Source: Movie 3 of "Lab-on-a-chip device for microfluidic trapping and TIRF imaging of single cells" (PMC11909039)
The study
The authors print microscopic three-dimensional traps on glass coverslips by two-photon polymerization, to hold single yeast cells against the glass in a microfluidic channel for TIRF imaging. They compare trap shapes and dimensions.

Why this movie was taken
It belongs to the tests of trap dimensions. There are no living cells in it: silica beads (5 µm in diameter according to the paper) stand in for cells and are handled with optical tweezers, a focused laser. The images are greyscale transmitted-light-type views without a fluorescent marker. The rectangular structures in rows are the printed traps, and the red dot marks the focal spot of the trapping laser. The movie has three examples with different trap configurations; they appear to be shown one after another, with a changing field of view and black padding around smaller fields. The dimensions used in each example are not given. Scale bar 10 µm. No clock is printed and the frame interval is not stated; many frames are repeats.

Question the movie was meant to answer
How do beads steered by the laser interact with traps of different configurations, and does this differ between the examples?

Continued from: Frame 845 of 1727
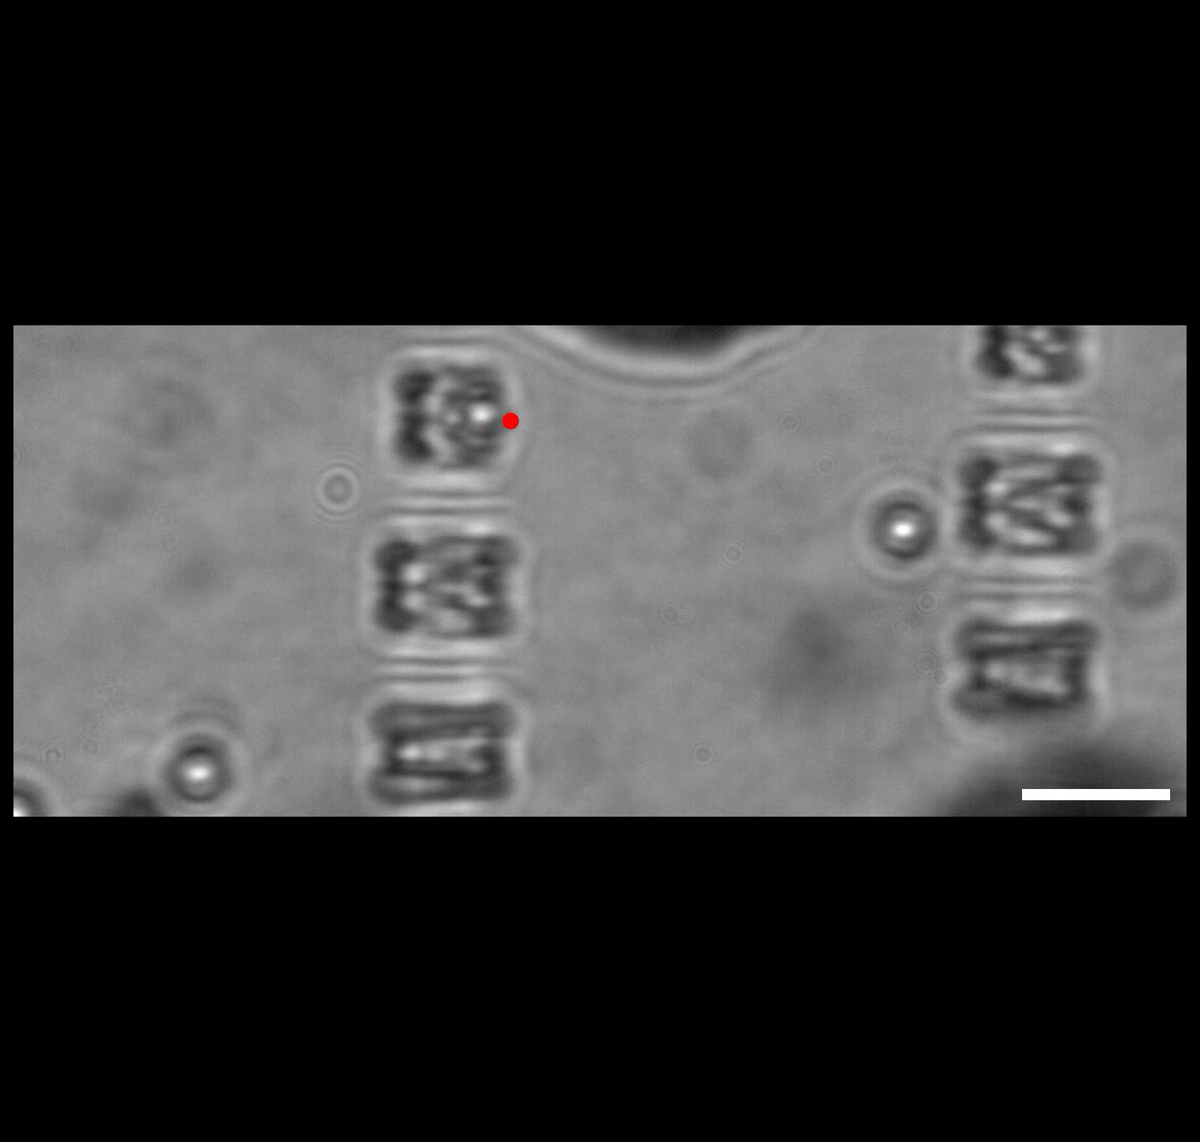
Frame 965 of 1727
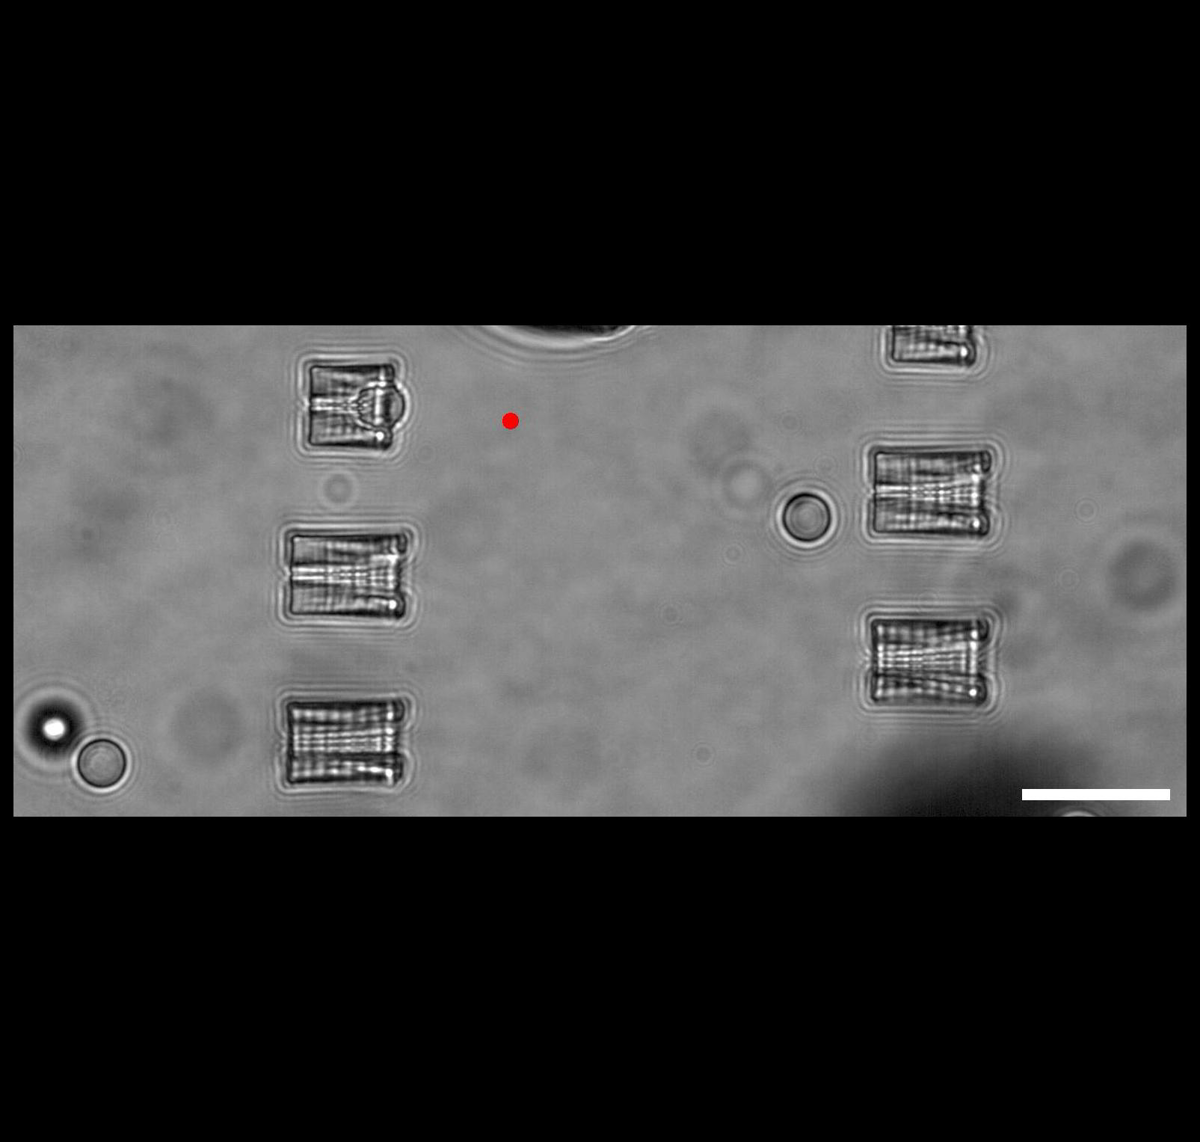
The cage has kept its bead through the second outward pass, but little optical force was acting on it by the end. The laser moved from the mouth to about 9 µm away before the cages and beads came into sharp focus; if it shares the imaging objective, any return to the bead's level came too late to grip it. The focal plane then swings through the cages, past them, and back before settling, and the bead keeps its place throughout, so seating does not need the tweezers' pull. With the laser so far off, that focal sweep does not test upward escape. Once stage and focus are steady, a drifting free bead changes from a broad, faint halo to a compact bright core, which fits settling toward the glass and shows no sweeping flow.

In focus, the cage's inner walls clearly taper away from the mouth, from nearly the bead's width to little more than 1 µm at the rear. The bead, about 3.3 µm across by the scale bar, sits where they narrow with its outer fifth or so protruding, which strengthens the idea that the funnel blocks deeper entry. True retention against a pull of known strength remains untested.

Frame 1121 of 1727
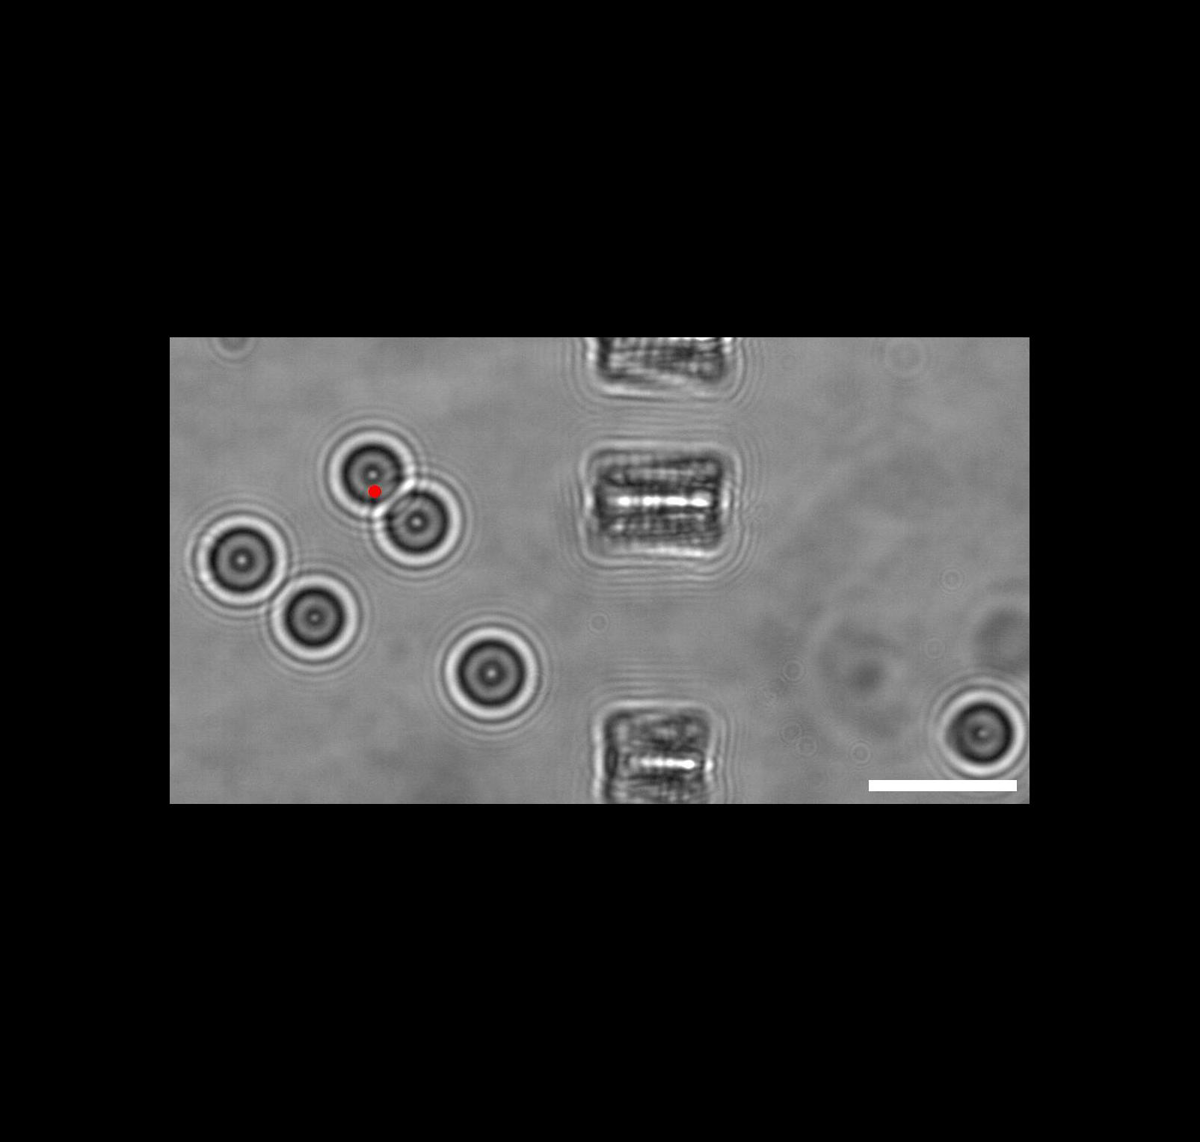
The third example begins here, with a new group of beads and different cages in view, so the second bead was never withdrawn and the laser strength applied to it remains unknown. The tweezers have not begun loading. The laser lies about 1 µm from the centre of one of two closely neighbouring beads and about 15 µm from the nearest cage, so it may be aimed at that bead, but the offset means a firm hold is not shown. The second bead is close enough to be drawn in too, which would complicate a single-particle test.

All six beads well within view show the same sharp rings, a dark annulus inside a bright one, so they probably lie at a similar height. This is the look of resting beads seen from the other side of focus than in the second example. None has the blurred halo and bright core of a bead held by the laser, which also suggests that nothing is trapped yet.

The cages stand farther apart than before, and each of the two most visible ones has a bright axial streak, probably light guided by a narrow channel. Defocus hides the wall taper and entrance, and no bead is evident inside.

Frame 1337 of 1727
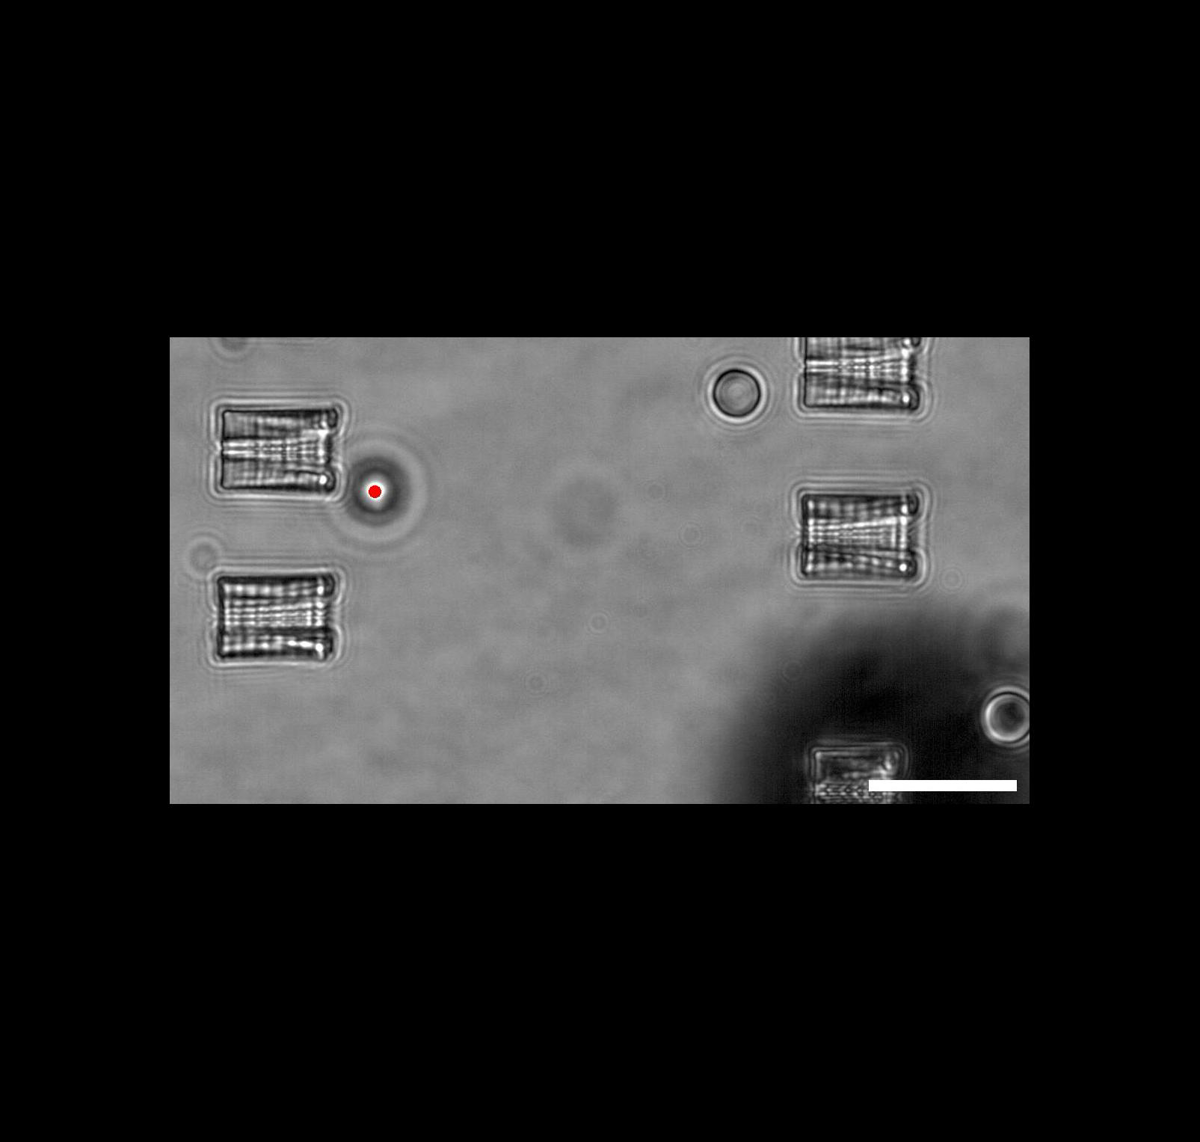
The tweezers have captured a single bead and carried it through a gap in the cage row to the mouth side of a new cage; loading has not begun. The captured bead is the outermost of the group. It first drifts nearly 3 µm toward the laser while its neighbours stay fixed, from too far away for direct optical pull, so a current or loose Brownian drift probably moves it. The stage then brings it within about 1 µm of the focus, where it snaps onto the laser and its sharp rings turn at once into a blurred halo with a bright core, as a bead pulled off the glass would look. The close pair never responds, although the laser had rested about 1 µm from one member, so those beads are probably stuck to the glass.

While refocusing sharpens cages and free beads, the held bead keeps the same halo. Its height is therefore locked to the focal plane, supporting a laser that shares the imaging objective.

On the way, the bead passes a small cage with a bead seated at its mouth. The surrounding cages, free bead and dark patch match the second example's field, so this is that cage, still holding its bead at the same place across the cut. The new target is its longer neighbour, whose inner walls taper away from the waiting bead, about 2.5 µm outside the mouth and 3 µm off axis. The cage beyond has a more nearly parallel channel.

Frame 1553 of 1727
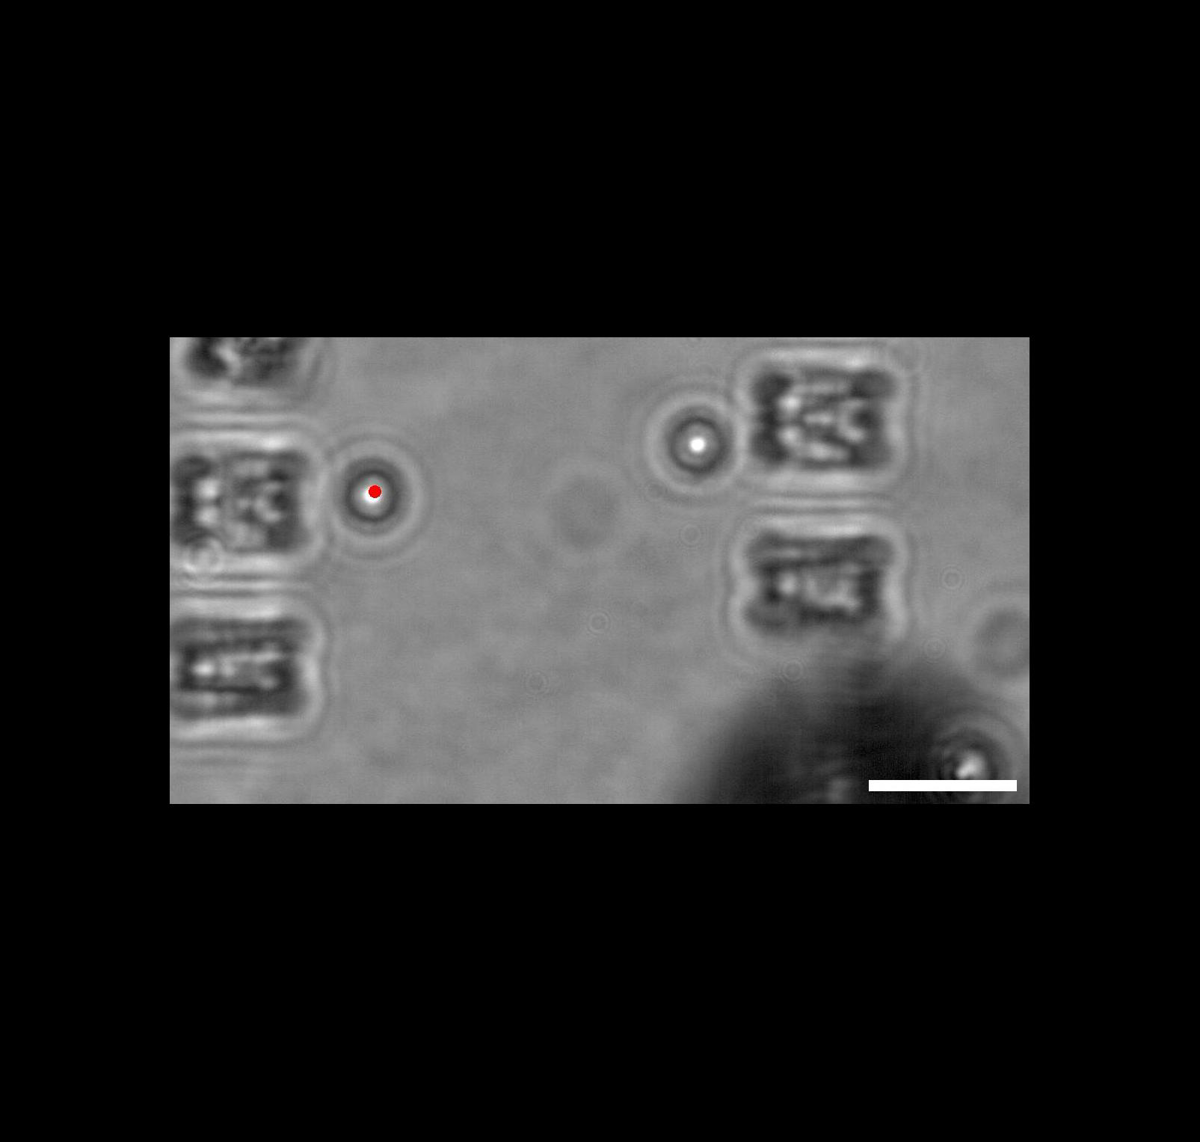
The tweezers are positioning the bead for loading, and the cage has not yet admitted it. Stage movement cuts the bead's offset from the cage axis from roughly 3 µm to about 0.5 µm, then backs the mouth off so that about 3 µm of water separates them. Passing close to the mouth's corner, the bead stays on the laser, so any contact there did not dislodge it.

Height is adjusted too. The free beads first develop dark centres and the cages blur strongly, while the held bead keeps its broad halo, probably because it is lifted with the focus. The focus then swings through the glass plane to its opposite side: free beads turn bright-centred, and the held bead becomes compact and much like them. It has probably been lowered until the coverslip stops it, so the height lock noted earlier has a limit. That would place it level with the cage interior, though weaker trapping is also possible. Free beads nearby move only with the coverslip, so no strong flow is helping.

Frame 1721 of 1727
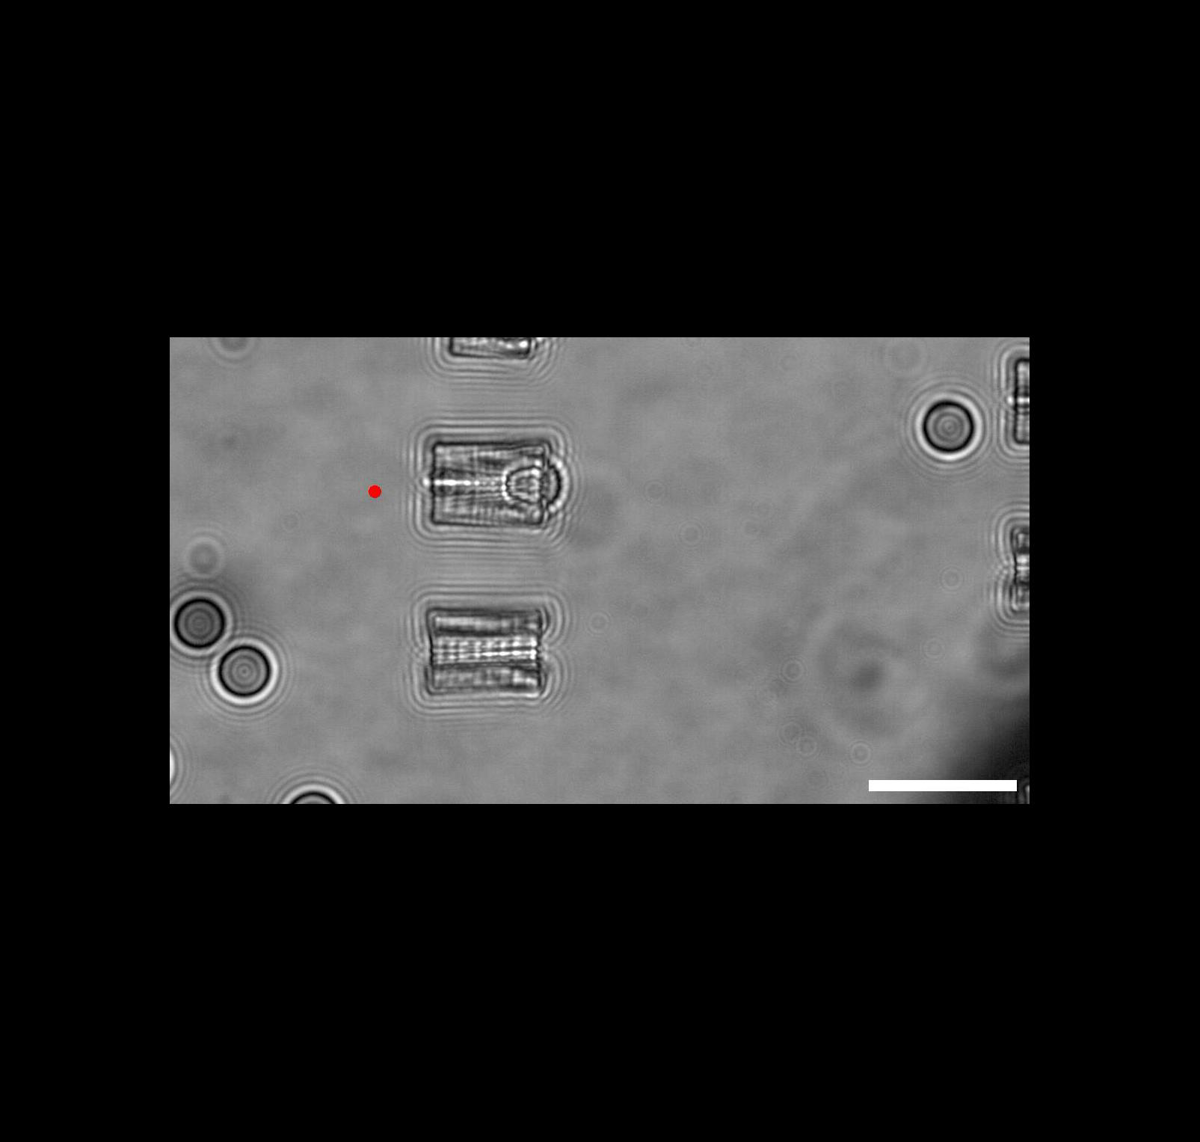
The third cage has admitted the bead but stopped it close to the mouth. As the coverslip carries the cage over it, the bead advances about 2 µm into the opening, falls behind the laser and stops. It then stays in the mouth while the laser passes the far end, so wall contact probably overcame the optical pull, though weakened trapping could contribute. Refocusing shows the inner walls narrowing around the bead, from nearly its width at the front to about 1.4 µm at the rear, with roughly a fifth of the bead protruding, which supports a funnel stop.

The seated bead and free beads come into focus together, consistent with the bead having been lowered near the glass, where TIRF needs a cell. Focus alone cannot show that it lies within the evanescent field.

The bead stays seated through focus changes, but the laser is then about 11 µm away, so no outward pull is tested. Across examples, the first cage, with nearly parallel inner walls, took its bead deeper and later released it, while the two tapered cages stopped theirs at the mouth, at almost the same depth although this cage is about 2 µm longer than the second. Wall taper therefore seems to matter more than cage length for where a bead stops. Retention strength cannot be compared, since only the first shows an effective pull.

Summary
This cell-free system tests how printed cages capture yeast-sized particles. Optical tweezers hold a silica bead while the stage carries a cage over it; wall contact and trap strength then decide whether it follows the laser or stays. No time scale is given, so times are frame numbers.

In the first example, the bead starts at the mouth (frame 1), is inside and left behind by 217, begins moving outward at about 421 and is free by 537. In the second (from about 693), a shorter, tapered cage stops its bead near the mouth by 841 and still holds it at 965. In the third (from about 1121), a bead snaps onto the laser at about 1180–1183, is carried past the second example's cage, which still holds its bead (1276), to the tapered cage next to it, and is probably lowered to the glass by 1553. It is seated, partly protruding, by 1721.

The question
The movie answers this partly. All three cages admit a steered bead and keep it when the laser passes beyond the far end. Entry depth differs: the first bead's centre goes nearly 3 µm in, between almost parallel walls (217), while the second and third stop about 1 µm in, where the walls taper (841–965, 1721). The second and third cages differ in length by about 2 µm yet stop the bead at the same depth, so taper is the likelier cause. Only the first shows reversible capture, with the tweezers withdrawing the bead (421–537). The second bead stayed through outward passes, even with the laser resting 0.8 µm from its centre (832–841). The focal height then was similar to that used to steer the third bead, so wrong height alone is not a convincing explanation, but power is unknown. The third was not pulled outward. Retention therefore cannot be ranked here, with one steered bead per configuration. The authors' supplement reports that beads could not leave through the rear or roof, and that firmness of hold showed no consistent link to trap dimensions.

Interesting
First, capture may be selective for size. In-focus free beads measure about 3.3 µm by the scale bar, not 5 µm, and the walls where beads stop are about as far apart as that. I am confident of the mismatch but not its cause, which could be calibration, bead batch or optical edge effects. Calibrating with a stage micrometer and loading beads and yeast of graded sizes would test it.

Second, the second and third beads seat with about a fifth outside the cage. A yeast cell stopped there might have room to bud outward, but might also be easier to dislodge. The protrusion is clear; the consequences for cells are a guess. Time-lapse of budding cells under stepped flow would test both.

Third, a held bead's image tells its height. It keeps a fixed halo while the focus moves, showing that the trap follows the focal plane, until the bead looks like its resting neighbours and has probably met the glass (1553). The first bead's release began with stage and focus steady, so a power change or yielding friction may have set its timing. Force-calibrated pulls at several heights and powers, plus TIRF of membrane-labelled yeast, would separate wall retention from poor laser coupling and show whether seated cells touch the coverslip.

